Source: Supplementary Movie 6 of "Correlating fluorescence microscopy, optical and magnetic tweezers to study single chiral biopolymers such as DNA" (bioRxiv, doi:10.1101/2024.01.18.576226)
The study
The authors built an instrument combining an optical trap, rotating magnetic fields and fluorescence microscopy, and use it to pull and twist single DNA molecules in vitro while imaging them. No cells are involved.

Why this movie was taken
It is a force-extension (stretch-release) experiment filmed in fluorescence, without applied twist. The DNA, a construct of about 15 kbp made from phage lambda DNA, is labelled with the intercalating dye SYBR Gold (488 nm excitation), so brightness reports dye-labelled DNA. Labels in the frames mark the anchor bead (5 µm, fixed to the glass, coated with DNA), the DNA tether and the trapped bead (3 µm, magnetic, held by the optical trap). The protocol moves the stage back and forth, nominally at about 1 Hz with about 5 µm amplitude; exposure is nominally 40 ms. Single panel; the printed clock runs from 0.00 to 48.12 s. No scale bar is visible in the frames checked. The display contrast differs between the first and last frames; the reason is not stated.

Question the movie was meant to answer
What can be seen of a labelled DNA tether, and of the two beads, while the distance between the beads is changed?

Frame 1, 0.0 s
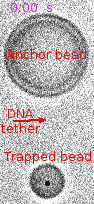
A single DNA molecule of about 15 kbp bridges two beads here: a glass-fixed anchor bead coated with DNA and a magnetic bead held in the optical trap. DNA in solution is an entropic spring. Thermal motion coils the slack molecule, so pulling its ends apart costs little force until it nears its contour length, after which it stiffens steeply. Bare DNA of this size has a contour of about 5 µm. SYBR Gold slips between base pairs, making the DNA visible but also lengthening and partly unwinding it, by up to 1.7-fold in length when saturated (PMC8136779). The authors report over 30% for labelled tethers, so about 6.7 µm is likelier here. Moving the stage will carry the anchor bead to and from the trap, stretching and releasing the tether without applied twist.

This opening view is in transmitted light, in which DNA about 2 nm thick is invisible, so the missing strand says nothing about whether it is attached. Both beads show the same dark rim, which is bead-edge optics and not a dye-labelled coat. On the scale printed in the paper's companion movies, which fits the trapped bead's nominal diameter better than the anchor's, the gap is about 5.3 µm. That is roughly 80% of the dyed contour, so the DNA is probably well extended. The trapped bead sits about 0.1 µm toward the anchor from the fixed dot, as a modest pull would produce.

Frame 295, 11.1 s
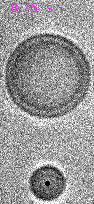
The DNA tether has been stretched and released twice by now, and it works as a sharply nonlinear spring. By the printed clock, the anchor bead comes closest near 1.4 and 5.3 s and turns back at full stretch near 3.3 and 7.2 s. A cycle therefore lasts about 3.9 s, not the nominal 1 s, with the stage moving steadily at about 1.6 µm/s between turns. The gap swings between roughly 3.3 and 5.8 µm.

The trapped bead reports the force. It sits still while the gap is below about 5 µm. Above that it is drawn toward the anchor ever more strongly, by about 0.55 µm at full stretch, and it returns on each release. At 8.76 s it is back at rest with the anchor still approaching and the gap near 3.8 µm. This is how a chain losing its last thermal bends should behave: a worm-like chain fitted to the bead's movement puts full stretch at about 90% of contour.

In both cycles the bead is pulled slightly less on release than on stretch at the same gap, by about 0.05 µm. That may mean that the DNA lengthens a little under tension, perhaps by taking up dye. The strand itself remains invisible, and the final darkening covers background and beads alike, so it reports illumination, not DNA.

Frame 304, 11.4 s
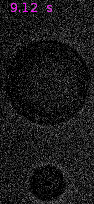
The DNA tether reaches its slackest point and pulls too weakly to move the trapped bead. Between 8.76 and 9.12 s on the printed clock, the anchor bead comes about 0.5 µm closer, leaving a gap of roughly 3.3 µm, the same closest approach as in the two earlier cycles. The trapped bead stays put throughout. For DNA held at about half to two-thirds of its contour, the worm-like chain model predicts only about 0.1 to 0.2 pN. The molecule probably coils as fast as slack is supplied, because DNA of this size relaxes in well under a second.

Medium and beads fade together, probably because the transmitted light is being turned down to unmask SYBR Gold fluorescence. No strand has emerged yet.

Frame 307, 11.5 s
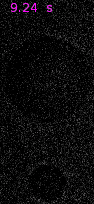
The tether passes its slackest point and the stage begins to stretch it again. Between 9.12 and 9.24 s on the printed clock, the anchor's faint rim moves about 0.2 µm back from the trap, opening the gap from roughly 3.3 to 3.5 µm. This is when the earlier cycles reversed too. The trapped bead stays put within the noise, consistent with slack DNA pulling too weakly to displace it. In other work, DNA of this length relaxes in roughly tens of milliseconds or less, so the molecule probably sampled many coiled shapes in this time while its average tension stayed near 0.1 pN.

Both beads still appear as dark silhouettes against a brighter medium, so leftover transmitted light still dominates. SYBR Gold on the anchor's DNA coat does not yet show as a bright rim, although that coat should carry far more dye than a single tether. The unseen strand is therefore no evidence of detachment: most of the image sits near black, and a weak signal would be lost.

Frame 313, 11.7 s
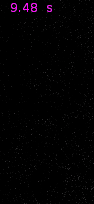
The DNA tether is being stretched again but stays in its slack range. At 9.36 s the anchor's last traceable rim has moved back about another 0.15 µm, leaving a gap of roughly 3.6 µm, so the reversal seen at 9.24 s continues at about the usual pace. The trapped bead has not moved. That fits the earlier cycles, in which it responded only once the gap passed about 5 µm. By 9.48 s both beads are too faint to follow.

The beads remain darker than the medium while everything fades, so the remaining signal is still mostly residual transmitted light, with no added SYBR Gold emission along the tether or around the anchor's DNA coat. Since even the coat stays dark, the fluorescence is probably either not being excited yet or below the display threshold. Tension generally favours intercalation, so slack DNA might hold somewhat less dye, but that could not explain beads and medium fading together.

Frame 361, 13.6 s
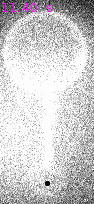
The DNA tether now shows itself: SYBR Gold traces one continuous, straight strand from the anchor bead to the edge of the trapped bead, so the molecule had not detached while it was invisible. After almost two seconds of darkness, medium, coat and strand all light up at once between 11.28 and 11.40 s on the printed clock. That points to excitation or display being switched on, not to sudden dye binding.

The strand spans roughly 6 µm, near the dye-lengthened contour, and is probably under tension of a few piconewtons that suppresses sideways thermal bending. The anchor must have gone on retreating in the dark. Keeping its earlier rhythm, it would have turned near 11.0 s, so the next release has probably already begun. The strand's apparent width is optical blur plus saturation, since DNA is only about 2 nm thick.

The anchor's bright rim fits a dye-labelled DNA shell, although its stronger glow on the tether side could be uneven illumination. The trapped bead shows no obvious rim, consistent with carrying little DNA. Saturation prevents judging dye density or strand number.

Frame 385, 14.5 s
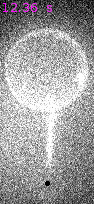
The DNA tether is being released again, this time with the strand itself visible. From 11.40 to 12.36 s on the printed clock, the anchor bead approaches the trap by about 1.3 µm without reversing, and the visible strand shortens from roughly 6 to 4.7 µm. Its end at the trapped bead moves little. A bright patch on the anchor, probably clumped coat DNA, keeps its place on the bead, so the bead moves without visible rotation.

The strand stays straight as it shortens. Excess length is probably taken up in thermal bends that an exposure averages: even at about 0.2 to 0.3 pN, sideways excursions would be only 0.1 to 0.2 µm, below optical resolution.

Shortening should concentrate dye along the strand, but its brightness cannot be read, because strand and coat start out clipped at full white. The medium itself dims by about a fifth in this second, probably through bleaching or falling excitation. The strand's narrowing therefore reflects less saturation, not DNA thinning or dye loss caused by slack.

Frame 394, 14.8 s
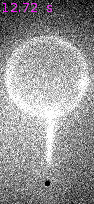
The DNA tether goes on slackening at a steady pace. Between 12.36 and 12.72 s on the printed clock, the anchor bead comes roughly 0.5 to 0.6 µm closer without reversing, at about 1.6 µm/s, the speed of the earlier cycles, and the visible strand shortens to about 3.9 µm. Its end at the trapped bead stays put within the noise. With a dye-lengthened contour near 6.7 µm, the worm-like chain model predicts tension falling from about 0.26 to 0.15 pN.

Even so, the strand does not sag. Mid-strand thermal excursions should grow only to about 0.15 to 0.2 µm, still below optical resolution, so the coiling remains hidden. The strand no longer dims, and it may carry slightly more signal per unit length, as expected if the same dye occupies less length, but noise and saturation prevent a firm reading. Its width does not change measurably.

The bright patch on the anchor keeps its position on the bead within the noise, so rotation still looks unlikely. Its blurred, changing shape would suit a loose DNA tuft.

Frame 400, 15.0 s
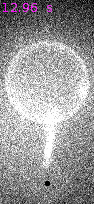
The DNA tether is released to its slackest point. Between 12.72 and 12.96 s on the printed clock, the anchor bead moves another 0.4 µm toward the trap, reaching the same closest approach as in the transmitted-light cycles, so this is probably where the stage turns. The visible strand measures about 3.8 µm. It seems to shorten little, because its faint far end is found slightly farther from the anchor, but that end scatters by a similar amount from one image to the next, so no movement is established. At this extension the DNA should pull with only about 0.13 pN.

The strand tilts a few more degrees as it shortens. The anchor also drifts a little sideways as it approaches, and a fixed sideways offset between attachment points makes a shorter strand lean more, so geometry is enough to explain most of the tilt without the trapped bead rotating. The strand looks a little fuller, weakly supporting the earlier idea that the same dye occupies less length.

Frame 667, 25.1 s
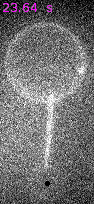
The DNA tether survives three more full stretches, at 14.9, 18.8 and 22.7 s on the printed clock, with no sign of lasting slack. Each reaches about 6.2 µm and draws the strand's far end 0.3 to 0.5 µm toward the anchor. The last release shows this clearly: from 22.68 to 23.64 s the anchor approaches by about 1.7 µm, but the strand shortens only from roughly 6.3 to 5.1 µm, because its far end slides back about 0.5 µm. The trapped bead was therefore pulled off the trap centre by taut DNA and is relaxing back, while the worm-like chain model predicts a fall from a few pN to about 0.4 pN.

The slack strand looks hazy between about 16.3 and 17.8 s, then it and the coat sharpen from 18.0 s, most simply because the focus was adjusted.

Medium and coat are dimmer than at 12.96 s, probably partly from bleaching. Once refocused, the strand is brightest when taut: at 22.7 s it gives about 1.5 times the signal per unit length of the slack strand at 20.8 s. The coat, which bears no tension, does not share this. Uneven illumination cannot explain it, since the gain appears at a fixed place beside steady background. Tension favours SYBR Gold binding (PMC4557362), so extra dye is plausible, but focus or dye orientation could contribute.

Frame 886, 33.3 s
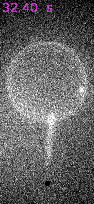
The DNA tether is still whole after two more full stretches, at 26.5 and 30.5 s on the printed clock, and here it relaxes fully again. From 30.5 to 32.4 s the anchor bead approaches by about 3.1 µm, and the visible strand shortens from roughly 6.2 to 3.4 µm. By the worm-like chain model, tension falls from a few piconewtons to about 0.1 pN. The far end slides back only in the first part of the release. Over the last second it shows no shift beyond the noise, because the DNA is then too slack to displace the trapped bead.

The brightening under tension recurs. The strand gives about 1.3 times the signal per unit length at 26.5 s, and about 1.7 times at 30.5 s, that it gives when slack just before, so its total signal more than doubles. A fixed amount of dye spread over more DNA length should do the opposite. Tension-driven intercalation fits, though focus and dye orientation are not excluded.

The slack strand stays straight and is fainter, but not measurably broader, so thermal bends remain hidden. At comparable extension, strand and coat are little dimmer than at 23.64 s, so bleaching has been slow, perhaps offset by dye exchange with solution.

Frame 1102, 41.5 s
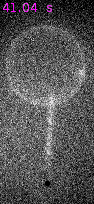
The DNA tether is intact after two more full stretches, at 34.3 and 38.3 s on the printed clock, and here it is being stretched again from slack. Near 40.2 s the anchor bead is at its turning point. By 41.04 s it has retreated by about 1.25 µm at about the earlier release speed, as a back-and-forth ramp would. The visible strand lengthens from roughly 3.4 to 4.7 µm, while its far end shows no shift beyond the noise. The worm-like chain model predicts a rise from about 0.1 to 0.3 pN, so the tether is mainly losing thermal coiling, not stretching its backbone.

In this slack range the strand becomes slightly fainter per unit length, as expected if the same dye spreads out. The two full stretches before it did the reverse, with the taut strand about 1.7 times as bright as the slack one. The strand is also consistently brighter on release than on stretch at the same separation. That lag is what dye taken up under tension and shed slowly would produce, though a focus difference could mimic it.

At matching extension, strand and coat resemble 32.40 s, so little further bleaching is evident.

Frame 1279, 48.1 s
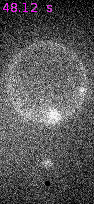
The DNA tether breaks, ending the force-extension cycle. After two more full stretches, at 42.1 and 46.2 s, it is still continuous at 47.76 s with the anchor bead nearing its closest approach. By 47.88 s it is gone, replaced by a bright clump on the anchor and a smaller, fainter one at the trapped bead's edge. DNA left at both ends points to a cut within the molecule rather than a lost attachment. The two clumps together carry about as much signal as the strand did, roughly two-thirds of it on the anchor, so the cut was probably nearer the trapped bead, though uneven illumination and coat DNA limit this. Each fragment has recoiled within 0.12 s into a thermal coil.

Force alone is unlikely to have cut it: the DNA is near its slackest, where the worm-like chain model predicts about 0.1 to 0.2 pN, whereas overstretching takes roughly 65 pN, and it had just survived far stronger pulls. Excited intercalating dyes generate reactive oxygen that nicks DNA, and a second nick near the first severs it (shown with YOYO-1, PMC5561226). Photodamage is therefore the likeliest cause, and the authors blame it for tether breakage even with oxygen scavengers. It gave no warning in the strand's brightness.

By 48.12 s the anchor clump looks slightly broader and dimmer. Coil motion, defocus or bleaching could explain this.

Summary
A single dye-labelled DNA molecule links a glass-fixed anchor bead to an optically trapped bead and acts as an entropic spring: thermal coiling shortens it, and tension rises steeply near its contour length, about 5 µm if bare and about 6.7 µm with the reported dye lengthening. By the printed clock the stage cycles every 3.9 s or so. In transmitted light (0–9.4 s) the trapped bead stays put until the gap passes about 5 µm, then is drawn about 0.55 µm toward the anchor at full stretch (3.3, 7.2 s) and returns on release. Between 11.28 and 11.40 s SYBR Gold fluorescence appears, revealing an intact, straight strand. It then undergoes nine more full stretches, the last at 46.2 s, lengthening to about 6.2 µm and shortening to about 3.4 µm, its far end pulled inward only when taut. From about 18 s, after refocusing, the strand is brightest at each full stretch. It breaks between 47.76 and 47.88 s, near its slackest point, leaving a labelled clump at each bead. Photodamage is the likeliest cause.

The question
The movie answers this clearly for visibility and partly for mechanics. The labelled tether appears as one continuous line that shortens and lengthens with bead separation and stays straight even when slack (12.36, 23.64 s). The anchor shows a labelled DNA coat; the trapped bead shows no clear rim in single images and only a very faint one when many are averaged. Bead outlines are clear in transmitted light (0.00 s), but the tether is not; in fluorescence the tether is clear, but the trapped bead is not, and its strand end stands in for it. The final frame (48.12 s) shows separated DNA ends. Force is not displayed, so the tensions are model estimates, and lengths assume the scale of the paper's companion movies. Thermal bends are unresolved, and early saturation prevents dye counting.

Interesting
First, the DNA breaks close to its slackest point, at an estimated 0.1–0.2 pN, after surviving far stronger pulls. Labelled clumps at both ends suggest nicks meeting on opposite strands. I am very confident of the break, moderately of photodamage. Test: compare tether lifetimes across excitation doses and scavenger concentrations.

Second, after refocusing, the taut strand gives about 1.3 to 1.7 times the signal per unit length of the slack one, cycle after cycle, although the same dye should spread thinner. It is also brighter on release than on stretch at the same separation, and in transmitted light the trapped bead is pulled slightly less on release. Dye binding under tension and leaving slowly would explain all three, because extra dye also lengthens DNA. I am confident of the brightening, less so of the cause: focus or dye orientation could contribute. Test: vary stretch speed and dye concentration with a force record, and repeat after washing out free dye.

Third, the fragments differ: the anchor's clump holds roughly two-thirds of the signal, so the cut may lie nearer the trapped bead. Confidence is low, because illumination is uneven and coat DNA adds signal. Test: integrate unsaturated, illumination-corrected brightness over many breaks to see whether cuts favour a site.

